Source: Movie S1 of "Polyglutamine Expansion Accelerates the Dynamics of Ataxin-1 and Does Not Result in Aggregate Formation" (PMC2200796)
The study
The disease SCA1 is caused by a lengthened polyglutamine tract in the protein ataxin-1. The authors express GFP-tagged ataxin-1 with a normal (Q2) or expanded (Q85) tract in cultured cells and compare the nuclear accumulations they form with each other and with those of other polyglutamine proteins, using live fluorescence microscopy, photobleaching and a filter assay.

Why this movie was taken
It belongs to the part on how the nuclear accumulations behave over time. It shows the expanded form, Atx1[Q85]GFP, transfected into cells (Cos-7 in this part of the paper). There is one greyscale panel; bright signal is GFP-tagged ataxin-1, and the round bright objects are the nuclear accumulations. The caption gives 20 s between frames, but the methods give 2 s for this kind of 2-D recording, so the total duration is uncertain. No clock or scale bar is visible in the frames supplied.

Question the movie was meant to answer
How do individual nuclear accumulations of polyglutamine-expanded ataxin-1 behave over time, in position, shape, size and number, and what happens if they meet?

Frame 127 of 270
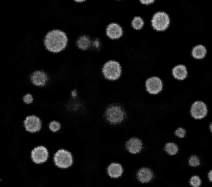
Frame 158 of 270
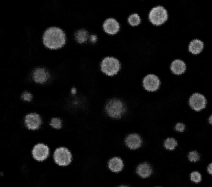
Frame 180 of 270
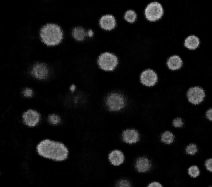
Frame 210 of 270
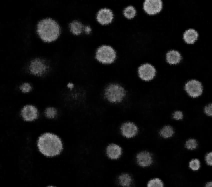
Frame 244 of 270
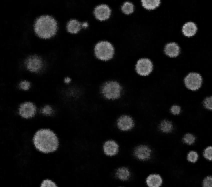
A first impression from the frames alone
The late fusion flows about twice as slowly as size predicts. Seen in frames: the waist is still visible at frame 177 and the product is still clearly elongated at 193-200, whereas the central pair went from separate at 26 to a smooth ellipse by 31-35. From the earlier notes, the relaxation constant is about 13-14 frames against 5-7, for a product only 7-27% wider. Established knowledge: for a simple drop this time scales with radius times viscosity over surface tension. Inference: viscosity rose, surface tension fell, or the surroundings resist more. Age and accumulated light dose are confounded, and location differs too.

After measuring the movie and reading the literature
One late droplet merger rounds up unusually slowly
In one cell nucleus filled with liquid-like droplets of the SCA1 disease protein, the one late merger of four took about twice as long to become round as its size predicts from the three early ones, but one slow event cannot tell us why.

When two liquid drops merge, surface tension pulls the pair into a sphere and viscosity resists. For a simple liquid, rounding time grows with radius, so a departure hints that the drops or their surroundings differ. The first reader thought the last fusion in this nucleus too slow for its size.

What cannot be tested comes first. There is one late fusion, one nucleus and no second movie; age, light dose and place are confounded, so the cause is open.

The observation holds, for 1 of 1 late fusion against 3 early ones. The lower-left pair touches at about frame 170-171 and keeps a waist to about 177-178; the central pair goes from contact at 26-27 to a smooth ellipse by 31-33. Fitted relaxation constants are 7.1, 5.6 and 8.0 frames early and 15.8 [12.4-22.1] late. With a common resting offset, the early three agree per unit radius (0.67, 0.63, 0.68 frames per pixel at offset 0.025) and the late one stands at 1.24. The last halving of deformation took 7, 5 and 5 frames early and 15 late. Results against this: a zero offset reduces the gap to 1.78 against 1.22-1.53, and one free-offset window makes the late event equal to the central one per radius. The direction is consistent; the factor, about 1.6-2, is soft.

Artefacts fare badly. The same analysis recovers known constants from synthetic drops of matching size and brightness. Thirteen bodies followed in both periods move as much per frame late as early (ratio 1.09 [0.76-1.62]), where a halved frame interval would give 0.44. This also argues against nucleus-wide stiffening. Strain was small.

Three causes remain. Ordinary variation between drops or sites is my lead at about 45%: published fusion times span fourfold, but the tight early trio counts against wide scatter here. Ageing or light hardening is about 30%: the timing fits, with one event. Confinement is about 15%: the late product keeps an aspect ratio of 1.11 near its old axis, but unfused bodies reach 1.08, and the early upper-left event is also near an edge yet not slow.

The source paper plots total fusion times but not against size, age or place; all four figures were viewed. Later work calls these bodies liquid droplets whose exchange slows under stress, and links nucleolar fusion to chromatin or nucleoplasm. What is left as new is a size-corrected difference within one nucleus: real, modest, and resting on one slow event.

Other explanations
1. Ageing or light-dose hardening of drops (about 30%). For: E3 is the only late fusion; its parents' core signal had fallen from 169/162 to 131/119 (bleaching and focus not separated); ataxin-1[85Q] bodies slow exchange under oxidant stress. Against: no second late event; nucleus-wide mobility unchanged, though this tests the surroundings, not the drop interior.
2. Local confinement or flattening at the nuclear boundary (about 15%). For: E3 is peripheral and largest; its product stays at AR 1.11, axis about 60 degrees against an initial 76, versus final 1.02-1.05 for E0-E2; radius 7% above the parents' volume sum. Against: E1 lies near the upper-left edge and is not slow; E1 and E2 show a 4-6% excess; unfused bodies reach AR 1.08. E3's parents moved only slightly less than the rest before contact (0.59 and 0.67 against a median 0.78 px2 at lag 10).
3. Denser parents: E3's were slightly brighter at the start (169/162 vs 156/143 and 157/136). Not separable from the best explanation.
4. Size alone (about 5%). E1, almost as large, is not slow; only unfavourable offset or window choices shrink the gap.
5. Frame-interval, focus or threshold artefact (about 5%). A halved interval is excluded by mobility; synthetic recovery is accurate. Tilt out of the plane is not tested.

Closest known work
Nearest: PMC2200796 (opened; source): same kind of fusions with about fourfold scatter in Q85 fusion time across cells. New here is only the size-corrected comparison of four fusions within one nucleus.
PMC6994494 (opened in part): GFP-ataxin-1[85Q] bodies are fusing liquid droplets whose exchange slows with arsenite and ATP loss; FRAP and fluctuation methods, not fusion time against radius. It cites Stenoien 2002 (fast- and slow-exchanging components; reference seen in a check, paper not opened).
PMC6879204 (opened in part): nucleoli take hours to round, attributed to nucleoplasm viscosity; a different body.
PMC8613291 (opened in part): simulated chromatin hinders nucleolar coalescence; no paired events in one nucleus.
PMC12254321 (opened in part): mobility differs between nuclear interior and periphery and chromatin affects condensate dynamics; no ataxin-1 fusion relaxation in the passages read.
PMC8514506 (opened in part): in vitro fusion time is proportional to radius, with a prefactor altered by viscoelasticity; supports the size correction.

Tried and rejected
Size-only scaling across all four (fits E0-E2 at common offsets 0.015-0.025, not E3). Halved frame interval. Nucleus-wide strain and stiffening. Threshold choice. Pipeline bias by size or dimness. Saturation or repeated frames. Matching Fig. 2B to E2 to fix the clock. Residual ellipticity as proof of arrest: only slightly above unfused bodies. My first draft treated the 1.7x free-offset spread of early events as true scatter; common-offset fits weaken that. E1/E2 parent sizes in a check were mis-seeded and replaced by a check.

